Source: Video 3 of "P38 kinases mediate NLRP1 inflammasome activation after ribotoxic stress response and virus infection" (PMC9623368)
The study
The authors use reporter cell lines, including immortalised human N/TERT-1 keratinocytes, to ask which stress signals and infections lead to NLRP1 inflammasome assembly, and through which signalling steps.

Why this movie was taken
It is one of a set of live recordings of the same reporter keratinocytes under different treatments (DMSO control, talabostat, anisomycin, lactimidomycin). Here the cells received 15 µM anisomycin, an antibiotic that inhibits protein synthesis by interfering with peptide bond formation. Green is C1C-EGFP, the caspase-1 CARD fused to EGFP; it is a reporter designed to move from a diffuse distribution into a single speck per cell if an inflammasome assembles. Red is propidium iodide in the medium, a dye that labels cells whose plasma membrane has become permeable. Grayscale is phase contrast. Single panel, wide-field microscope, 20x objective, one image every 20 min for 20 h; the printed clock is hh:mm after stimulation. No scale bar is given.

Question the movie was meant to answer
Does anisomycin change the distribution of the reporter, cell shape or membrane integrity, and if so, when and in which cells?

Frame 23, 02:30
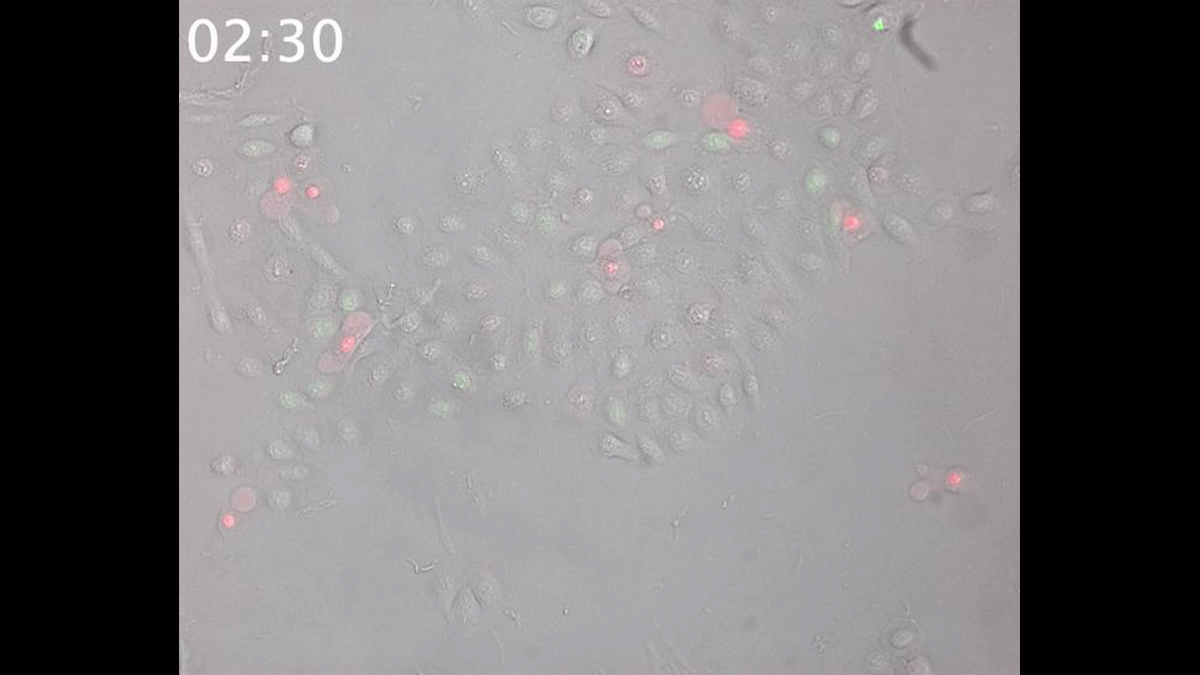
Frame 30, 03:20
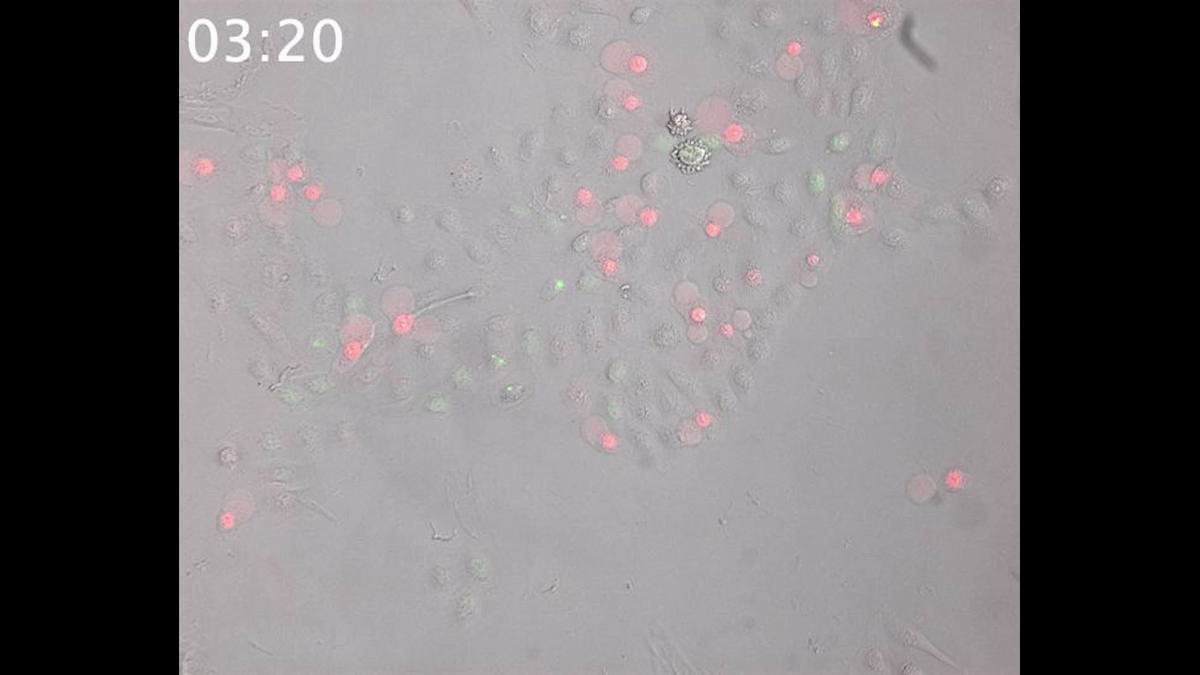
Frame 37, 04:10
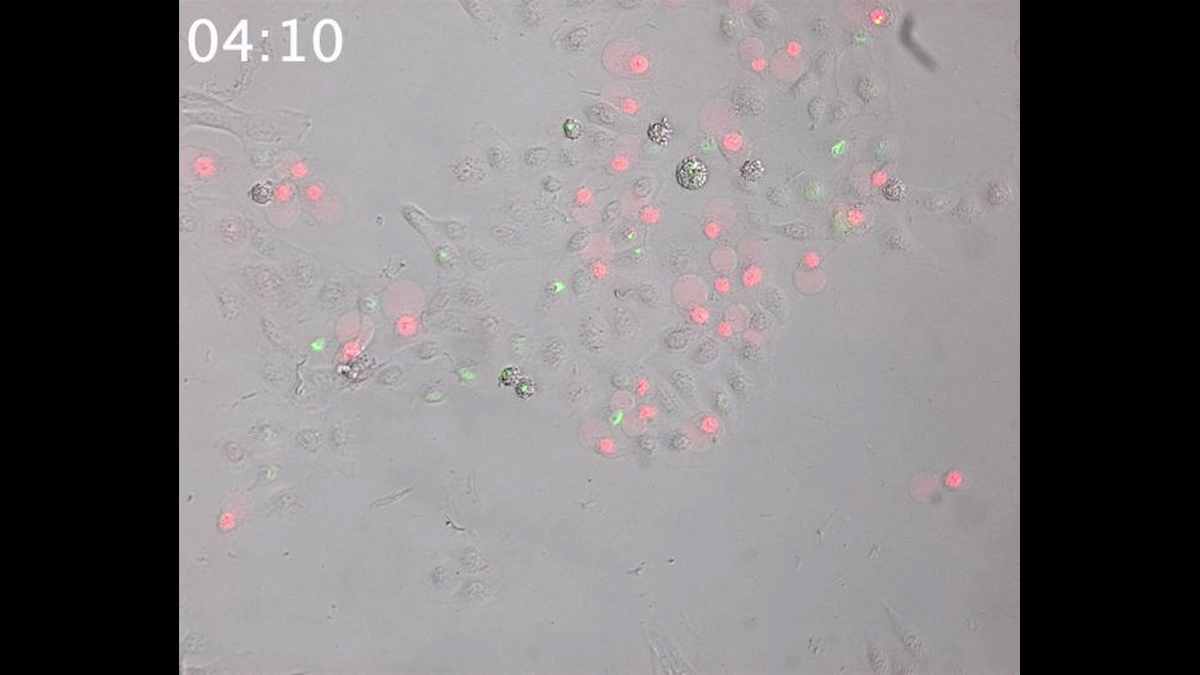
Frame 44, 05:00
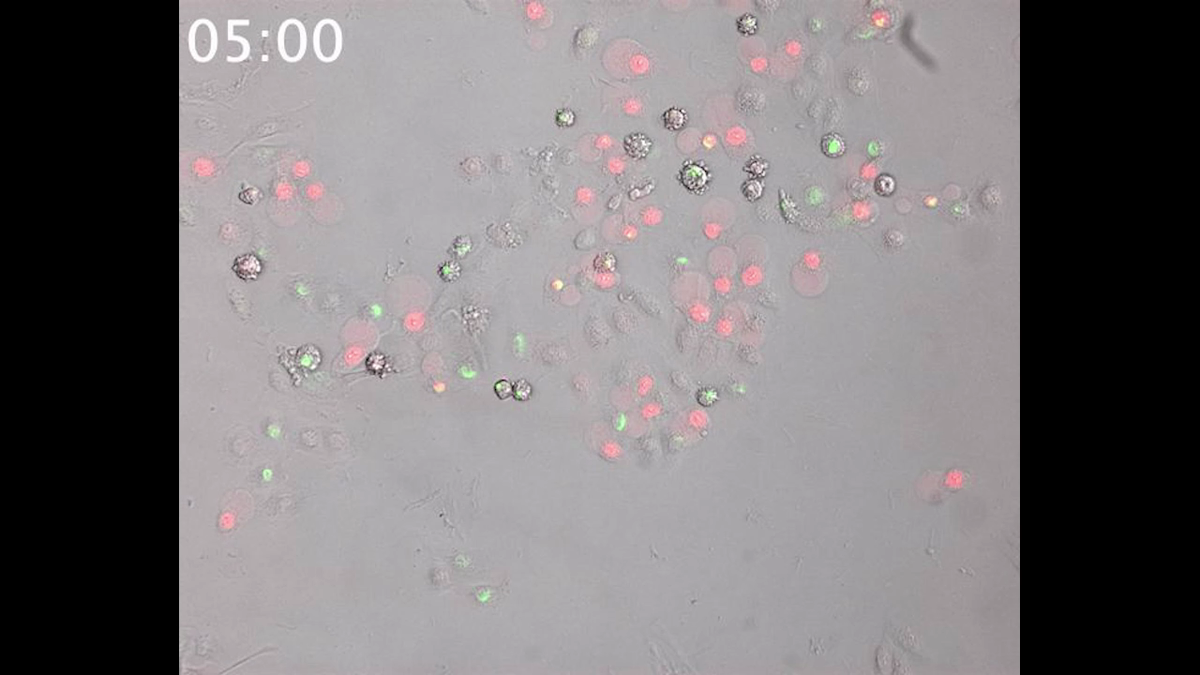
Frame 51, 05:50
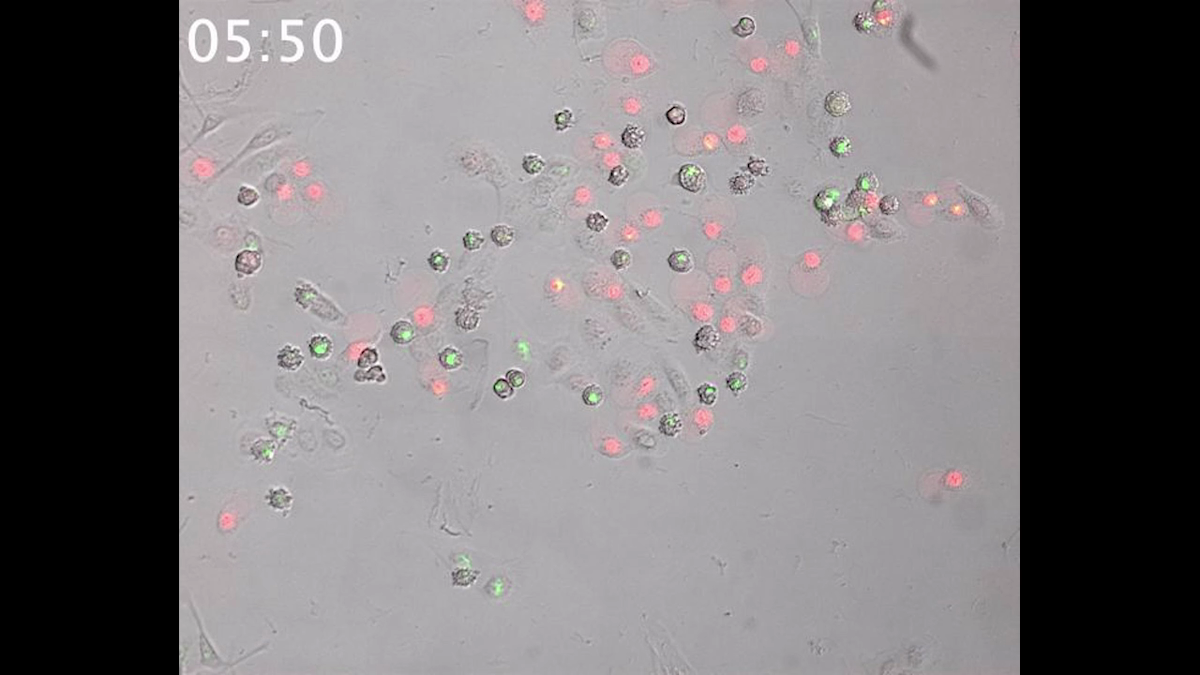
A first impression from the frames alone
Reporter-rich cells seem protected from early lysis and contract instead, so the reporter may alter the fate it reports. Seen: many early ghosts had little detectable C1C-EGFP, whereas many reporter-bright cells with compact signal contract and exclude dye for hours. Exceptions exist: the central speck cell ballooned about 100 minutes after assembly, and two neighbours with small foci took opposite fates. Established: the reporter has a CARD but no protease domain, and caspase-1 can drive apoptosis when gasdermin D is lacking. Inference: abundant reporter may occupy CARD sites, slow gasdermin D cleavage and give caspase-8 or weak caspase-1 signalling time to act. If true, the delay from speck to lysis should rise with reporter dose.

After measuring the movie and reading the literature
Brightest reporter cells miss early bursting; protection unproven
In one movie none of 21 cells that began visibly bright with reporter was among the 30 that burst in the first four hours, but brighter cells with a reporter focus were not more likely to shrink or slower to leak, so the movies do not show that the reporter protects cells.

The tests that would show protection by the reporter came out against it or empty. Among 73 cells with a reporter focus in the anisomycin and lactimidomycin movies, contraction at least an hour before dye entry was scored in 10 of 16 that started bright and 47 of 57 that started dim. Dye entered within an hour of the focus in 4 of 16 bright and 9 of 57 dim cells. The wait from focus to dye did not follow starting brightness (rho 0.07, p 0.57); only lactimidomycin alone gave a weak trend for the reader (p 0.04, uncorrected). Within the bright group, cells that ballooned and cells that contracted had started equally bright (p 0.95). The comparisons that would settle cause, the parental line and pools sorted by reporter level, cannot be made from these files.

One part of the observation stands. In the anisomycin movie, 30 cells ballooned and took up dye within four hours, and none had been visibly green beforehand. Of 21 cells that were green at 01:30, none lysed by 04:30; three ballooned near 05:00 and about 15 contracted. Chance gives this with probability 0.0005 to 0.006 for independent cells, or 0.02 to 0.06 if adjacent cells count as sister groups. Lactimidomycin agrees in direction but is far from significant; DMSO and talabostat cannot test it. So the claim covers one field of one movie.

The focus tests have a blind spot. Only one of the 30 early ghosts showed a speck before lysis, because compressed green hides weak reporter. A dim cell that assembles and bursts is mostly outside them.

Contraction looks like a general death route. The paper shows caspase-3 and PARP cleavage with anisomycin with or without NLRP1, and an early dye wave that needs NLRP1 followed by death that does not. With lactimidomycin, though, death is largely lost without NLRP1, yet those cells also contract. Some contraction may therefore lie downstream of the inflammasome, as known for caspase-1 when gasdermin D is low. No marker in the movies separates these routes.

Why bright cells miss the first wave is untested. Chance in one field, shared ancestry or cell state, and a decoy effect like that of natural CARD-only proteins all remain. Most bright cells were still diffuse while others lysed, which points to a difference before assembly.

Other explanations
1. CARD decoy, the reader's reading (about 12%). For: 0 of 21 early; V4 delay trend p 0.04. Against: tests a, b and d, and the pooled and main delay tests; the 3 of 21 that ballooned were as bright as the rest; most bright cells were still diffuse while others lysed, so any difference may lie before assembly.
2. Cell state or lineage (about 35%). For: bright cells often sit in adjacent pairs; lentiviral line. Against: no direct marker.
3. Chance or clonal sampling in one field (about 38%). For: clustered p 0.02-0.06; V4 not significant. Against: unclustered p 0.0005-0.006.
4. Detection and display (about 15% as the main cause). For: specks unseen in 29 of 30 ghosts; contraction concentrates green and rounded cells look brighter, which would create the reader's impression. Against: does not explain 0 of 21, measured before any contraction.
5. Green lost on lysis: rejected.
6. Caspase-1-driven apoptosis, independent of reporter dose: fits V4 and Fig S4B, and can operate alongside the NLRP1-independent route; not separable here.

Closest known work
PMC9623368 (source, opened): same cells and drug, bulk death in two phases; no dose-by-fate analysis.
Nearest for the idea: PMC7555848 (review, passages read): CARD-only proteins resembling the caspase-1 CARD bind caspase-1 (CARD16 also ASC) and can inhibit it, with contrary reports. Same principle; differs: natural proteins, no reporter, no single-cell fate.
PMC6505044 (passages read): caspase-1 starts apoptosis when gasdermin D is absent or low. Same switch of fate; differs: knockout or low-gasdermin D cells, mostly mouse.
PMC11903881 (passages read): NLRP1-dependent gasdermin D cleavage with portimine A or anisomycin, and NLRP1-independent caspase-3/gasdermin E activation shown for portimine A, in primary keratinocytes without this reporter.
PMC10318405 (passages read): caspase-1 CARD-EGFP as an ASC-speck probe; I found no inhibition test.
PMC7190276 (abstract only): caspase-1 cleaves Bid without gasdermin D.
LEFT AS NEW: only the single-field count, 0 of 21 bright cells in the early lytic wave, cause unknown.

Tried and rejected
Texture cell detection over-counts, so cell number was bracketed. Automatic pre-lysis green mixed in neighbours, so every ghost was checked by eye. One delay script failed; its rerun used a threshold that bright diffuse cells crossed at once and was replaced by a local-sharpness detector. Added for this version: contraction, early-dye and within-bright tests (all negative) and Fig S4, which narrowed my earlier claim that contraction is NLRP1-independent. Not possible here: parental line, sorted pools, an ASC reporter, caspase or gasdermin markers. Searches on the reporter and on reporter interference found nothing on point.

